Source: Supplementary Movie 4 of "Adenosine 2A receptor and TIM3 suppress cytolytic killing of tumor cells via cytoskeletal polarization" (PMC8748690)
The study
The authors use mouse renal carcinoma cells (Renca) and CL4 T cell receptor transgenic CD8+ cytotoxic T cells, which recognise a haemagglutinin (HA) peptide, to ask whether the adenosine 2A receptor and TIM3 act on the direct encounter between T cells and tumour cells. T cells are either primed in vitro or recovered from RencaHA tumours in mice given CL4 T cells, with or without an adenosine 2A receptor antagonist and anti-TIM3 antibody.

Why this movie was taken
It is an example from the ex vivo imaging of T cells with Renca cells loaded with HA peptide. It is a single small field in label-free bright-field differential interference contrast (grey, no fluorescent marker), 40x oil objective, 37 °C. The methods give one image every 10 s for 15 min; this file has 40 frames, and its exact interval is not stated. No clock or scale bar is evident in the first and last frames. The treatment group of this cell, and whether it came from a tumour, are not stated for the movie.

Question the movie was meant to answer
How do the T cell's shape and position relative to the tumour cell behave over time when the two meet?

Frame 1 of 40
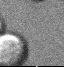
A CD8+ cytotoxic T cell kills by direct contact. Its CL4 receptor recognises HA peptide held on MHC class I of the Renca cell, and LFA-1 binding to ICAM-1 strengthens adhesion. In other CTL systems, actin first drives spreading over the target, then clears from the centre of the contact while the microtubule organising centre and lytic granules move up behind it to release perforin and granzymes. A stable synapse keeps the T cell in place and flattened against its target; a failing one shows as protrusions pointing away from the interface, or as the T cell sliding off its first contact site. Adenosine 2A receptor signalling, through cAMP, and TIM3 could weaken this cytoskeletal programme, so T cell shape and position are the readout here.

At the start, no synapse can be identified. One large, smooth, rounded cell lies partly in view, probably a peptide-loaded Renca cell judging by its size relative to the field, although nothing labels it. A second cell abuts or nearly abuts it, and a third just enters the field; too little of either shows to tell T cell from tumour cell. The exposed flank of the large cell is free, with no flattened partner or protrusion, so this looks like a state before engagement there.

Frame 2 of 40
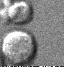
The cells are being carried rather than crawling, and no synapse has formed. The large cell, the probable Renca cell, shifts by about a third of its diameter in one frame yet stays round and smooth, with no leading edge or trailing uropod. Passive drift or settling of loosely attached cells fits this better than actin-driven migration, although stage movement could contribute.

A smaller rounded cell now lies beside it, and its size makes it a candidate T cell, probably the neighbour that was only partly in view before. If so, it moved further than the large cell, so the two also shifted relative to each other. A clear strip of medium separates them, which argues that the earlier near-contact was not a firm adhesion. The smaller cell's far side abuts other cell material, either another cell or a protrusion. That is the likeliest place for a contact, but proximity alone does not show receptor engagement.

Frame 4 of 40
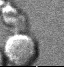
The smaller cell has probably begun to engage the large one, and its abrupt change of shape strengthens the case that it is the T cell. It first comes closer while still round, narrowing the strip of medium. By the current frame it has lost its round outline and pushed a broad, low-contrast lobe across the gap, so that it meets or nearly meets the probable Renca cell, while its denser body lies back from the contact. Drift alone would not reshape the cell, so active movement now adds to the passive carrying seen earlier.

The lobe's faint relief suggests a thin sheet, most likely a lamellipodium driven by Arp2/3-branched actin; a pressure-driven bleb, or a change in the cell's tilt or focus, is also possible. Such probing lets T cell receptors and LFA-1 sample a target. The large cell remains round, and no broad, flattened interface has formed, so this is at most first contact. The earlier guess that contact was likeliest on the smaller cell's far side now looks wrong.

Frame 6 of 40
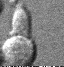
The T cell is turning first contact into a true cell couple, polarised along the axis to its target. Its dense body follows the lobe toward the probable Renca cell, and thin edges flare onto the tumour cell on both sides. By the current frame the T cell is elongated, with a broad base against the target, a small foot along its surface at one edge, and a tapered tail pointing away. That the body followed the lobe and the base persists favours a lamellipodium over a transient bleb.

Actin polymerisation probably spreads the base, with LFA-1 anchoring it, while myosin II contraction draws up the rear. The tail looks like the uropod of a migrating T cell, though adhesion to the neighbour behind could also stretch it. The T cell has therefore not yet rounded or flattened on its target as in a mature synapse. The Renca cell stays round, with no sign of killing; receptor signalling and granule position cannot be seen here.

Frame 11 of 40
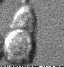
The T cell is consolidating its contact, changing from a stretched, migratory form into a shorter cap seated on the probable Renca cell. Its dense body, likely mostly nucleus, first lags behind a narrowed waist while the thin front stays on the target; the body then rounds up, loses its rear tail and moves down to the interface. By the current frame the T cell is about a quarter shorter, with a broad base facing the target and thin edges extending to either side, but its rear has already begun to narrow to a point again.

This order suggests that actin-driven spreading holds the front while myosin II contraction brings the body forward. The rear rounds off with no strand left behind, so a tether to the cell behind now seems a less likely cause of the tail. The tumour cell also shifts toward the T cell, by about a tenth of its diameter, as the T cell's body comes down, so they close from both sides and a maintained, load-bearing couple is likelier than sliding, although tilting could contribute to the shortening.

The Renca cell loses its round outline and becomes slightly egg-shaped, narrower toward the T cell. Traction through the contact or T cell membrane lying over its flank could do this. It shows no clear blebbing or collapse, and whether the granules have polarised cannot be judged here.

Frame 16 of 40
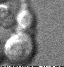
The T cell is failing to hold its broad contact and now seems to be attached to the probable Renca cell mainly by a narrow stalk. The loss is not steady: the base narrows, the dense body rounds up, the base spreads briefly again, and then it narrows once more. By the current frame the body is a compact spindle set back from the target, with the stalk in front and a renewed tail behind.

The cap I described as consolidating was therefore only a transient state. Probably the actin-rich front cannot sustain its spreading, and myosin II contraction draws the body back while residual LFA-1 adhesion holds the stalk. A thin sheet of low contrast could still lie beside it. The tail again reaches material behind the T cell, so a rear tether is plausible after all. Another cell has arrived alongside, but its role is unclear. The Renca cell remains slightly egg-shaped, with one flank beside the contact flattened, which fits a pull along the stalk or overlying membrane better than death, since no discrete bleb or collapse is clear. The T cell keeps roughly its original contact side, so this is weakened coupling rather than detachment.

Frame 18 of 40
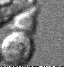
The T cell is redirecting its polarity: it gives up the stalk and swings its long axis away from the line into the probable Renca cell. The stalk shortens or disappears first as the body moves closer to the target; then, within one frame, the tail tilts and a thin protrusion extends from the opposite end, roughly parallel to the target's surface instead of into it.

Actin assembly has probably shifted to this new front while the old adhesion let go, allowing the cell to pivot. This fits an unstable couple and may begin sliding, although the neighbour now pressed along its flank could also be pushing it round. A dark strip separates the two cells, but DIC shading between curved surfaces could hide a thin contact, so detachment is not certain.

The tail now seems to end freely, so the rear tether I revived looks unlikely and a uropod fits better. The Renca cell regains a rounder outline as the stalk goes, without blebbing.

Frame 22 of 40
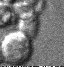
The T cell reverses its turn, re-engages the probable Renca cell and starts to translocate over it, so the sideways protrusion was a brief excursion and not the start of detachment, as I had suspected. The protrusion is withdrawn within one frame and the body points at the target again. A small foot then meets the tumour cell at one edge of the T cell's base, the tail thins, and the body rounds up. By the current frame the T cell sits broadly against the target, about 10 degrees further round its shoulder on the side away from the crowding cells, and the tail can no longer be followed.

Probably the side front lost its actin support while new assembly at the target rebuilt adhesion, with contraction drawing in the rear. The body's weaker relief fits flattening, but a focus change could look the same. Other cells now crowd its rear and may be pressing it down or along, so the broader contact need not be a stronger synapse. The Renca cell stays round, without clear blebbing.

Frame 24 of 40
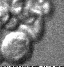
The T cell keeps translocating, spreading its base further along the probable Renca cell while its rear caves in, so the compact body seen at re-engagement gives way to a curved, crescent-like shape. A cleft first opens in the side facing away from the target. By the current frame a low band follows the tumour cell's shoulder, an arm rises from its outer end toward the crowded neighbours, and the body lies roughly 15 degrees further round the target, the fastest advance so far.

Spreading actin at the target's leading side together with contraction or indentation at the rear could produce this shape and carry the cell along. The arm may be a new protrusion or a stretched remnant of the rear held by a neighbour. However, the small dense structure in the hollow could belong to an overlapping cell, so part of the crescent may not be the T cell's own outline.

The wider base keeps the couple together, but an arm pointing away and a contact that moves both argue against a settled synapse: in another CTL system, translocation over the target and early protrusions away from the interface mark inefficient couple maintenance (PMC12207883). The Renca cell remains round, without clear blebbing.

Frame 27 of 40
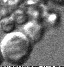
The T cell pulls itself back into one compact body and seats it more broadly on the probable Renca cell, so the crescent was a passing shape. The hollow at its rear fills within one frame, leaving a slanted, elongated body with a thin strand reaching the neighbours from its outer corner. The body then shortens and thickens. By the current frame it is a blunt dome, and the notch at its outer junction with the tumour cell has largely filled, giving the pair an almost continuous outline.

Contraction probably gathered in the arm while actin spread the base into the notch; a slight tilt could also smooth the outline. The strand suggests the arm was partly held by a neighbour. It is no longer evident now that the neighbours have rearranged and a gap has opened behind, so pressure from them is a less likely cause of the broad contact. This looks like the closest coupling since the earlier cap, but that cap was lost, so stability is unproven. The Renca cell stays round, without clear blebbing.

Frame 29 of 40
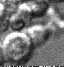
The T cell keeps its broad seat on the probable Renca cell but loses its compact dome shape, becoming polarised again between its target and a neighbour behind. Within one frame a thick band bridges the T cell's outer rear corner and that neighbour. By the current frame the bridge has thinned to a strand, and the T cell body has become a wedge leaning that way and slightly further round the tumour cell. A thin edge still reaches back along the tumour cell's surface, and the outer junction stays nearly continuous.

The T cell may be extending a new protrusion, or the neighbour, possibly another T cell, may be reaching in; without a membrane label the bridge's owner is uncertain. Either way, adhesion at the target probably resists the pull, so the couple holds better than in the earlier stalk phase. The rear link I thought had gone has returned, so the dome was not a settled synapse. The Renca cell's interior looks more mottled, but focus could explain this, and it remains round without clear blebbing.

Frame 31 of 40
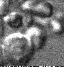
The T cell lets go of its rear link and draws itself in against the probable Renca cell, making its most compact pairing so far. The strand to the neighbour goes first, within one frame, leaving a rounded, broad-based body. By the current frame the outer side has pulled in by roughly a third, and the T cell lies along the tumour cell's flank, its outlines merging with the target's at the shoulder.

The T cell moved toward its target when the link was lost, so target adhesion probably outlasted the rear attachment. Myosin II contraction probably gathered in the outer corner while LFA-1 and cortical actin held the base. The stronger relief suggests a thicker, rounder body, although a focus change could add to it. This resembles a tight couple, but the earlier cap and dome were both short-lived, and a groove still marks the lower junction.

The Renca cell's mottling has softened, which favours focus over damage; it shows no clear blebbing.

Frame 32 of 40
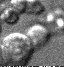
The T cell loosens its tightest pairing within one frame. It shifts outward along the probable Renca cell's shoulder and becomes a broader, more oval body, its outer edge further from the target. The outlines that had merged at the shoulder separate again, so each cell shows its own curved border, although the T cell's inner side still faces the target broadly and no clear strip of medium runs between them. The compact pairing was therefore another short-lived state, like the cap and dome.

Probably cortical contraction relaxed and the edge lying on the tumour cell withdrew, while some LFA-1 adhesion remained. A rear pull is less likely: the neighbours move away and no strand reaches them, though a thin tether could be missed. The Renca cell barely moves, so drift alone does not explain the separation, but a focus change could exaggerate the T cell's apparent size.

The Renca cell's interior looks more detailed, which also fits refocusing; it stays round, without clear blebbing.

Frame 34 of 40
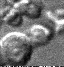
The T cell keeps loosening its hold on the probable Renca cell: its dense body rounds up and draws back, leaving a broad, low-contrast neck at the contact. Rounding comes first, with the lower base still against the target. By the current frame the cleft at the upper junction has widened, while the lower outline still runs almost continuously from one cell to the other. This resembles the earlier stalk phase, but with a wider link, so it is weakened coupling and not clear detachment.

Probably actin no longer keeps the body spread on the target, and cortical tension rounds it while LFA-1 adhesion holds a thin front. The Renca cell also shifts slightly the other way, so drift may add to the separation.

The neighbour behind changes from separate bright points into a continuous edge facing the T cell, perhaps a spreading front. A small projection lies between them briefly, but its owner is unclear and no pulling strand is evident. The Renca cell stays round, without clear blebbing.

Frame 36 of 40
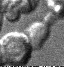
The T cell stretches again between the probable Renca cell and the neighbour behind it, so the rounding I described was brief. Within one frame a long, thin link joins its outer rear to the neighbour while a small spike points from its front over the tumour cell's shoulder. By the current frame the T cell is a fan, with a broad, low-contrast base reaching down the target's flank and a body tapering into the link.

The link swings round as the neighbour shifts, which suggests real attachment, making a rear pull more likely than I judged earlier. It could still be a uropod or the neighbour's own process. New actin assembly probably spreads the base while tension along the link elongates the body.

The Renca cell's edge beside the T cell is now sharply curved, with a grey strip at the upper junction, so contact is probably limited to the thin lower base, or is only close apposition. This is a strained couple, not a settled synapse. The Renca cell stays round, without clear blebbing.

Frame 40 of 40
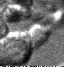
The T cell relaxes the strain on its rear and re-seats on the probable Renca cell, again without settling. The long link to the neighbour shortens to a taper within one frame and then to a faint remnant, while the T cell's front closes the strip at the upper junction, until the two cells share an almost continuous outline. By the current frame a shallow notch has reopened there, and the T cell is a small wedge with a broad inner side and a short tail pointing away.

Probably actin spread the front over the tumour cell's shoulder as the rear contracted or its tether slipped, then spreading faltered. The tumour cell's upper edge now looks flatter and uneven, perhaps from overlying T cell membrane, crowding or focus; early damage cannot be excluded, but clear blebbing or collapse is absent.

Over the movie, the T cell never leaves its target, yet it repeatedly loses its broad interface, regrows a tail and translocates 40–50 degrees around the tumour cell, away from its first contact site, before staying at the flank. That suggests persistent adhesion without stable synapse polarity, though this movie cannot link it to adenosine 2A receptor or TIM3.

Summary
CTL killing needs receptor recognition of HA peptide and LFA-1 adhesion to be converted into a stable, actin-supported synapse. In this movie the probable T cell couples to the probable Renca cell but keeps neither its shape nor its contact site. The cells first drift together (frames 1–2). The T cell then sends out a low-contrast lobe (frame 4), couples (frame 5), elongates onto its target (frame 6) and forms a broad cap (frame 11), while the Renca cell is briefly egg-shaped beneath it (roughly frames 9–17). It narrows to a stalk (frame 16), turns aside (frame 18), re-engages (frame 22) and travels round the target as a crescent with an outward arm (frame 24). A dome (frame 27) and a compact pairing (frame 31) follow, but it loosens again (frames 32–34), stretches between target and neighbour (frame 36) and ends as a small wedge with a short tail (frame 40). Probably actin spreading and myosin contraction alternate while residual adhesion holds the pair. The Renca cell shows no clear blebbing or collapse. The file's interval is not stated; at the 10 s given in the methods the movie would span 6.5 min.

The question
The movie answers this for one couple. Shape is unstable: broad interfaces (frames 11, 27, 31) alternate with a stalk, arms, tails and wedges (frames 16, 18, 24, 36, 40). Position is unstable too: the T cell stays at one pole of the target to about frame 17, moves 40–50 degrees round to the flank by about frame 29, and remains there to frame 40. Its body travels about one T cell diameter relative to the target, which fits the authors' description of this movie as a translocation after coupling in frame 5. In another CTL system, translocation and early protrusions away from the interface mark poorly maintained couples (PMC12207883). Cell identity is inferred, contact is blurred by DIC shading, and one couple of unknown treatment cannot show an effect of adenosine 2A receptor or TIM3.

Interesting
First, the T cell's broad contact is repeatedly lost and rebuilt and its tail regrows (frames 11–31), whereas CTLs forming conjugates elsewhere gradually retract the uropod (PMC4448150). The receptor may still signal while actin support fails intermittently. The shape cycling is fairly certain, its cause is not. Imaging F-actin with a calcium reporter would show whether signalling falls before or after each retraction.

Second, a rear link joins the T cell to a neighbour (frames 28–29 and 35–36), and the T cell compacts on its target after losing it (frame 31). Neighbours may mechanically compete with the synapse. I am moderately sure of a link, unsure of its owner or force. Differently labelled membranes, sparse plating or laser cutting of the link could test this.

Third, the couple's axis turns around the target mostly between frames 19 and 29, as other cells crowd in behind. The T cell could crawl, be pushed, or roll together with the target. The Renca cell's interior shows no matching turn from frame to frame, which weakly favours movement over its surface, though DIC shading limits this. I am confident of the turn, not the mechanism. Surface beads on the Renca cell, with labelled LFA-1, would separate these.

